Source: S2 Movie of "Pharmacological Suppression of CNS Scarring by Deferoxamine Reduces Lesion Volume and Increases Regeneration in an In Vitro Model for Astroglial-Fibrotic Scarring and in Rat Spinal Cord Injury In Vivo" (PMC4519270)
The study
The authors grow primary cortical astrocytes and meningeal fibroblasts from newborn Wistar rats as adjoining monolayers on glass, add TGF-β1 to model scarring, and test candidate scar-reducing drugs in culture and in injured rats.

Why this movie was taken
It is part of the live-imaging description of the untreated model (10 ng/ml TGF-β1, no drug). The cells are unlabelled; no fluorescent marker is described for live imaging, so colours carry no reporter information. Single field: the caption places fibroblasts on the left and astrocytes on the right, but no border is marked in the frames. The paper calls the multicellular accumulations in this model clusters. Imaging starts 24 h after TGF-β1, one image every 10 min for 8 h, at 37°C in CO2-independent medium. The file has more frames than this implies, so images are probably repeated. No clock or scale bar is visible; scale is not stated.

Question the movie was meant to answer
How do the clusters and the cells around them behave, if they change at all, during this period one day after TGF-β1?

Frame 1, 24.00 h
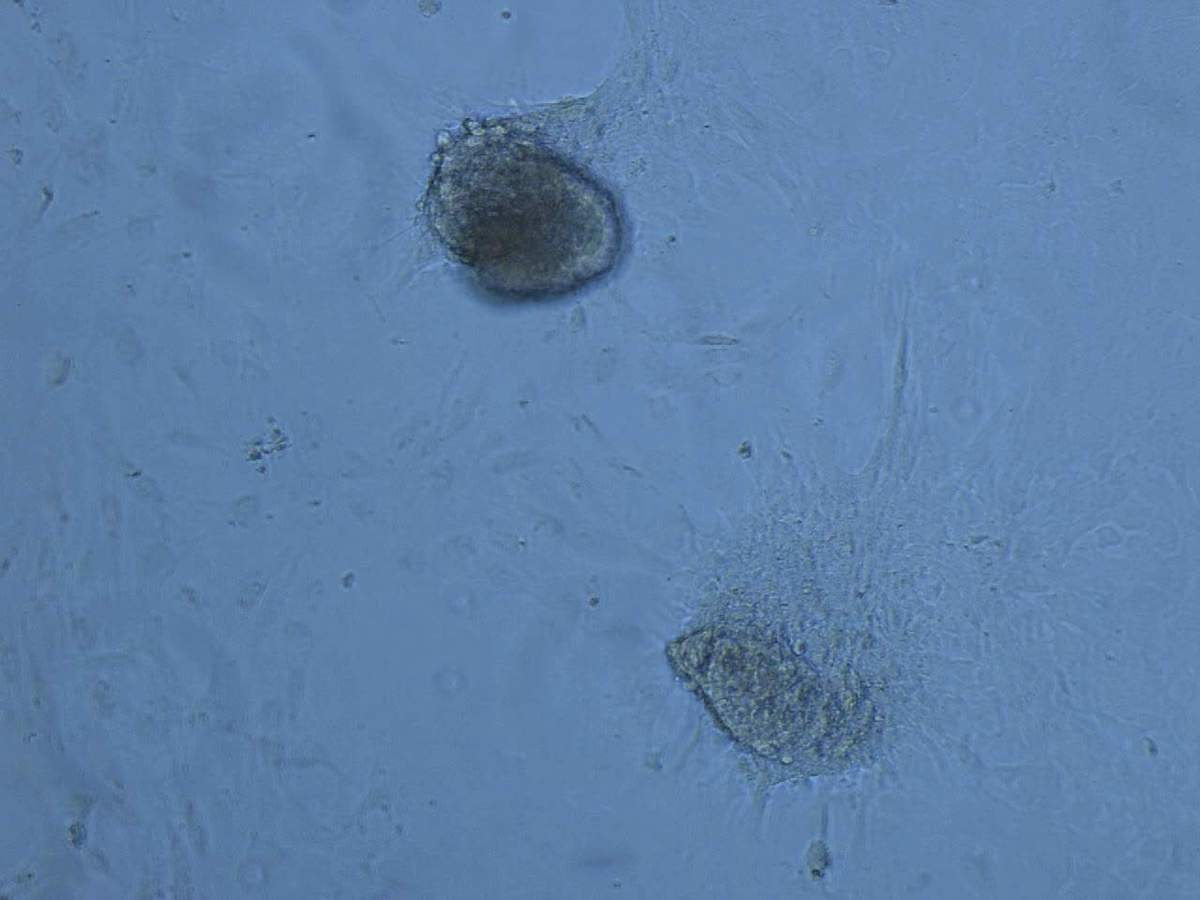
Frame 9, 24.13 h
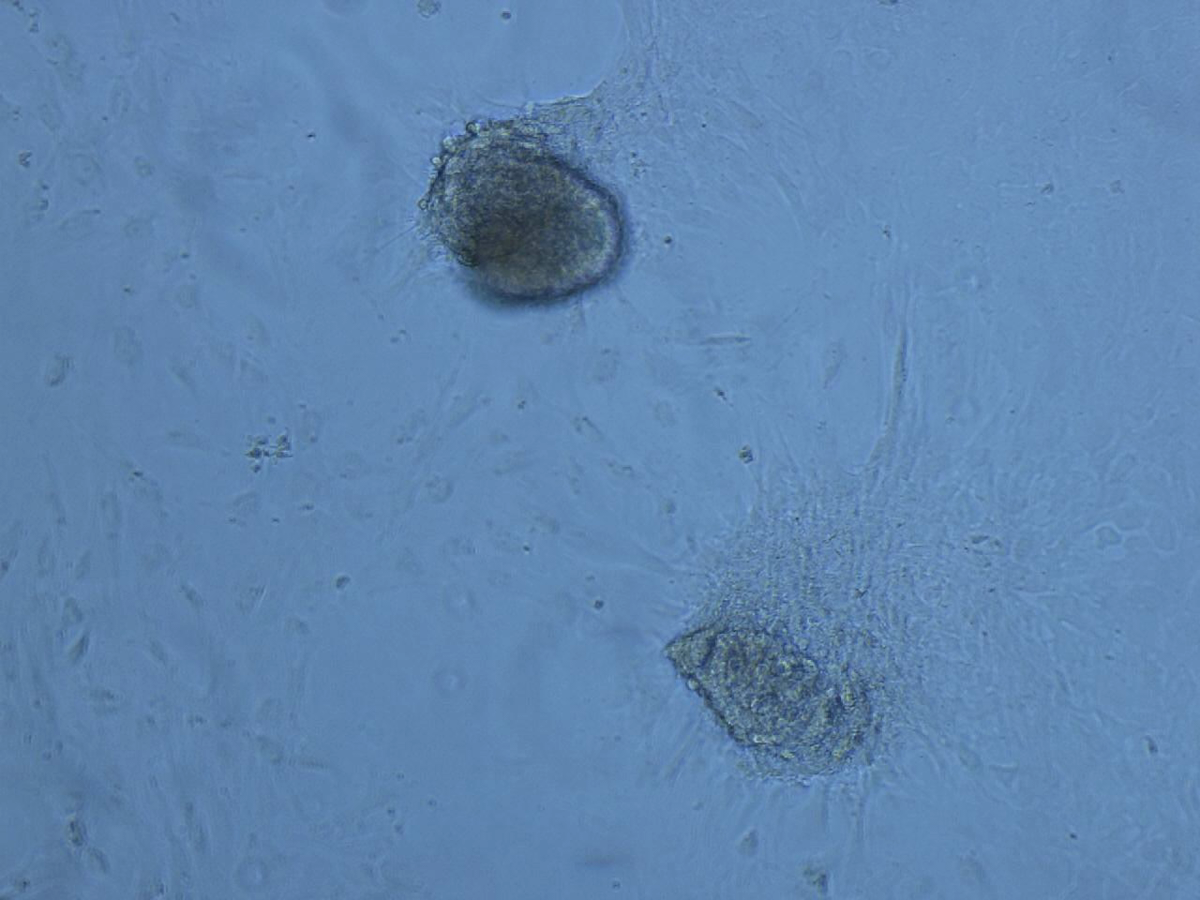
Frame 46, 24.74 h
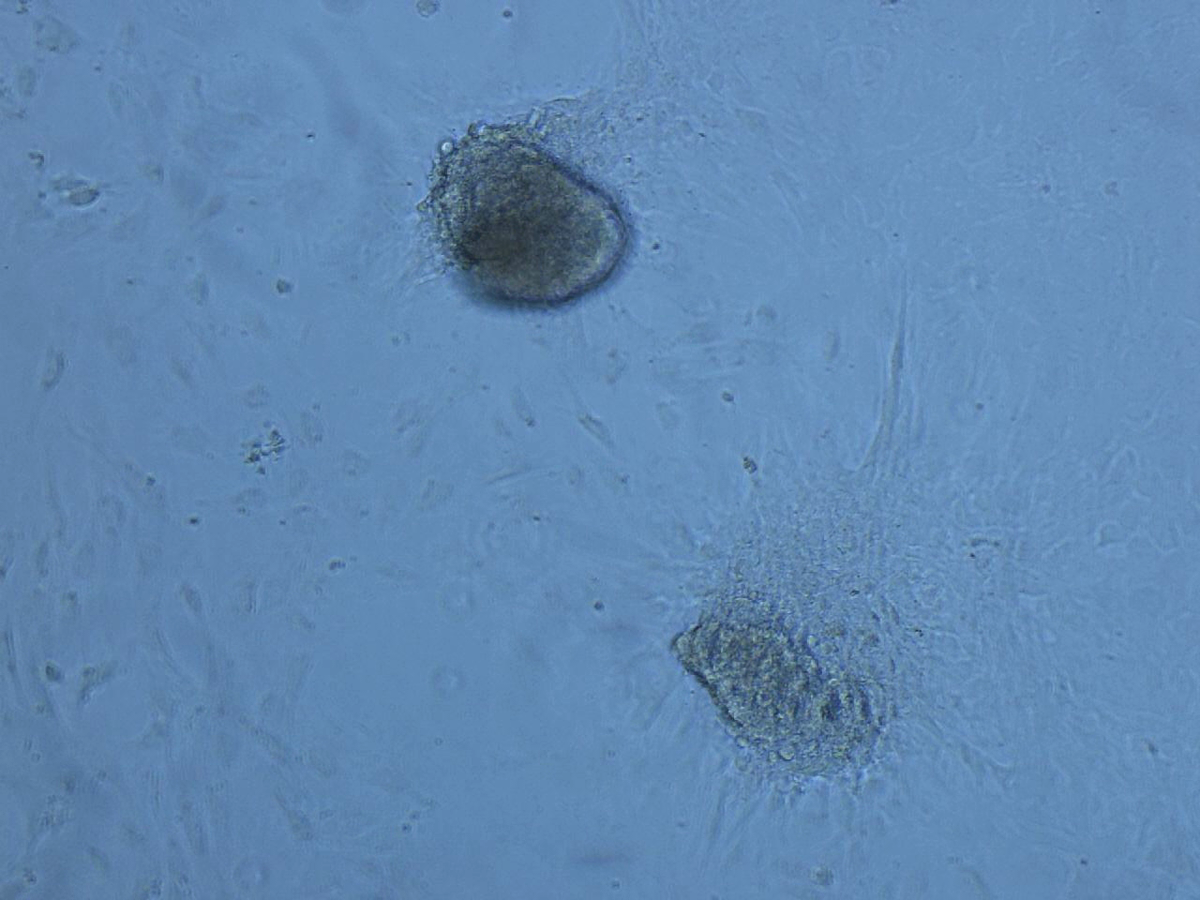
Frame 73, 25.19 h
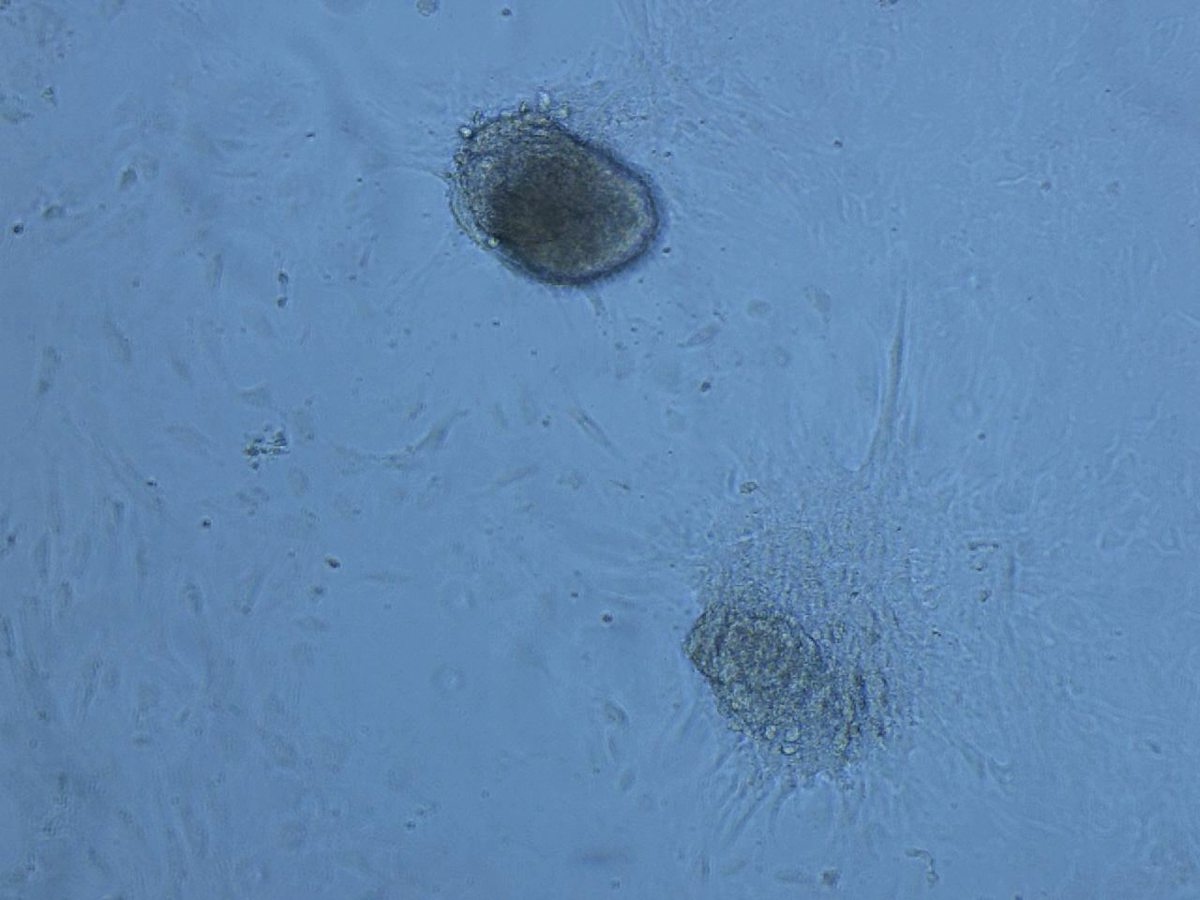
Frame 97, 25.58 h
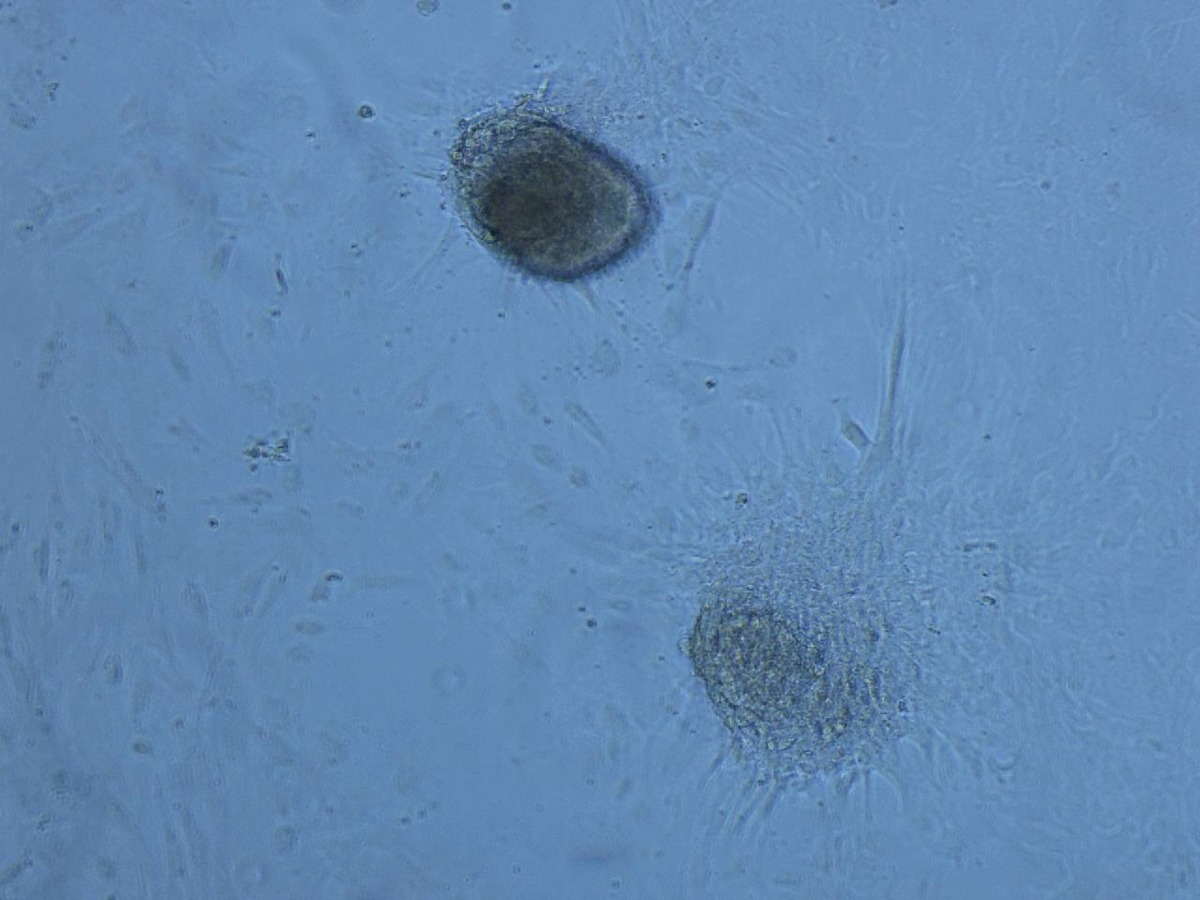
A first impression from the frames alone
Both clusters begin with parallel long axes and end with parallel long axes turned to a new direction, in the same sense. Seen: at 24.00 h both masses are elongated along the same oblique direction, with the fibroblast-side end higher and the astrocyte-side end lower. By about 31.8 h both lean the other way, with the astrocyte-side end higher. The upper one is nearly horizontal after the 29.53 h jump and then tilts slightly. The lower one passes through a round shape before becoming a teardrop. The notes describe translation and compaction but not reorientation. Inference: a tissue-scale tension field may set cluster orientation and may itself rotate as fibroblast-side anchors fail and astrocyte-side anchors take over. Alternatively, off-centre tethers apply a torque to each mass separately and the agreement is chance. The lower cluster probably reshapes rather than turns rigidly. With two clusters this is suggestive only.

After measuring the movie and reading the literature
Two scar clusters do not end parallel
In this one pair of contracting clumps of scar-forming cells, the long axes start at roughly similar angles but end about 45 degrees apart, and they change direction at different times, so a shared rotation is not supported.

First, what could not be tested: with one pair of clusters, no stress map and no perturbation, no cause can be assigned. S1 offers no second scorable pair.

The claim was that two clusters begin with parallel long axes, end with parallel long axes, and turn in the same sense. The ending fails. On 15 of 15 segmentation masks of this pair the final axes differ by 43-62 degrees: on darkness masks the upper lies near +10 and the lower near +55. Both lean up on the astrocyte side, which may be what the first reader saw.

The starting agreement is real but loose: within 10 degrees on 6 of 14 masks and within 23 on 12 of 14. The upper cluster is nearly round then, so its axis is uncertain.

Sense of turn does not support the claim, but it does not cleanly refute it either. The upper turns counter-clockwise on 14 of 15 masks. The lower turns clockwise on 13 of 15. They are opposite on 12 of 15 masks, or 11 of 15 once near-round images are left out. Two dense-core masks go against opposite turning. The lower change is close to 90 degrees and passes a near-round stage. Its interior mostly matches zero turn, with a few small clockwise steps, some poorly matched. It therefore appears to reshape more than turn.

Timing differs. Between images 332 and 340 the upper axis steps 13-23 degrees on all ten darkness masks, and the cluster jumps over 100 px as its fibroblast-side fringe is lost. The lower axis moves at most 7 degrees then, on all 15 masks. Between 244 and 252 the lower changes while the upper stays within 2 degrees on darkness masks. Texture masks, which include the pale fringe, do not reproduce the upper step. Drift is excluded as a cause.

The inference I favour is that each cluster responds to its own failing attachments. A tension field varying from place to place is not excluded, though nothing here requires one. In S1 one border cluster's axis steps 14-50 degrees clockwise between frames 35 and 36, as its lower edge breaks free. This is mainly a change of outline.

The source paper already reports contraction, pull towards astrocytes and drawn-in fibroblasts, illustrated in Fig 2. The passages and other figures opened give no axis angles. Searches returned no report of parallel cluster rotation, but as the end state is not parallel that absence carries no weight. The result scores low.

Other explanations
1. Rotating tissue-scale tension field: about 8%. For: roughly similar starting axes and shared movement right. Against: end gap 43-62 degrees on 15 of 15 masks and different timing. Not excluded: a field varying from place to place, as there is no stress map and only one pair.

2. Direct pull through the strand seen between the clusters around frames 340-376: about 6%. For: strand visible. Against: lower axis steps at most 7 degrees at the upper snap on 15 of 15 masks. A weak pull is not excluded.

3. Artefact of segmentation or imaging as the whole account: about 6%. For: low aspect ratios, mask-dependent start gap and sense. Against: end gap on all 15 masks, fibroblast-side background shift under 1 px, final shapes visible by eye.

Out-of-plane rolling of the upper cluster cannot be separated from an in-plane turn in one focal plane; it is a variant of the best reading.

Two random axes fall within 10 degrees in about 11% of cases and within 23 degrees in about 26% (arithmetic), so the initial agreement is weak evidence.

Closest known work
Nearest opened: PMC4519270 (passages; figures). Same: this movie, contraction, pull towards astrocytes, attached cells drawn in. Left over here: axis angles over time, the end gap, and axis steps at edge release; these add detail to the published account.

PMC12539185 (passages): review of astrocyte-meningeal co-cultures, TGF-beta clusters in 4 of 17 papers; no cluster orientation in the passages seen.

PMC11285874 (passages): aggregates on micropatterns, protrusions retract and cells detach with inward flow. Differs: confined aggregates, cyclic flow, no paired axes.

Not opened: PMC8060400, PMC9832972, PMC8786814 (titles and abstract openings only).

Ten searches were used (28 for this report); none returned a paper on parallel cluster rotation. The search covers titles and abstracts only.

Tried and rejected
- First full-size segmentation gave no output.
- My earlier statement that opposite turning holds at all thresholds: narrowed, since wider masks give 12 of 15.
- My earlier statement that the starts agree within 10 degrees except for the faintest outline: narrowed to 6 of 14 masks.
- My earlier S1 wording of a turn between frames 33 and 37 by the cluster: narrowed to an outline step at 35-36.
- Exact interior turn of the upper cluster at its snap: rejected, changes with patch size.
- Lower interior at 444-452: flat match curve, best value -20 to +30 across settings; no turn claimed.
- S1 as a second pair: not usable.
- Stage drift or field rotation: rejected.

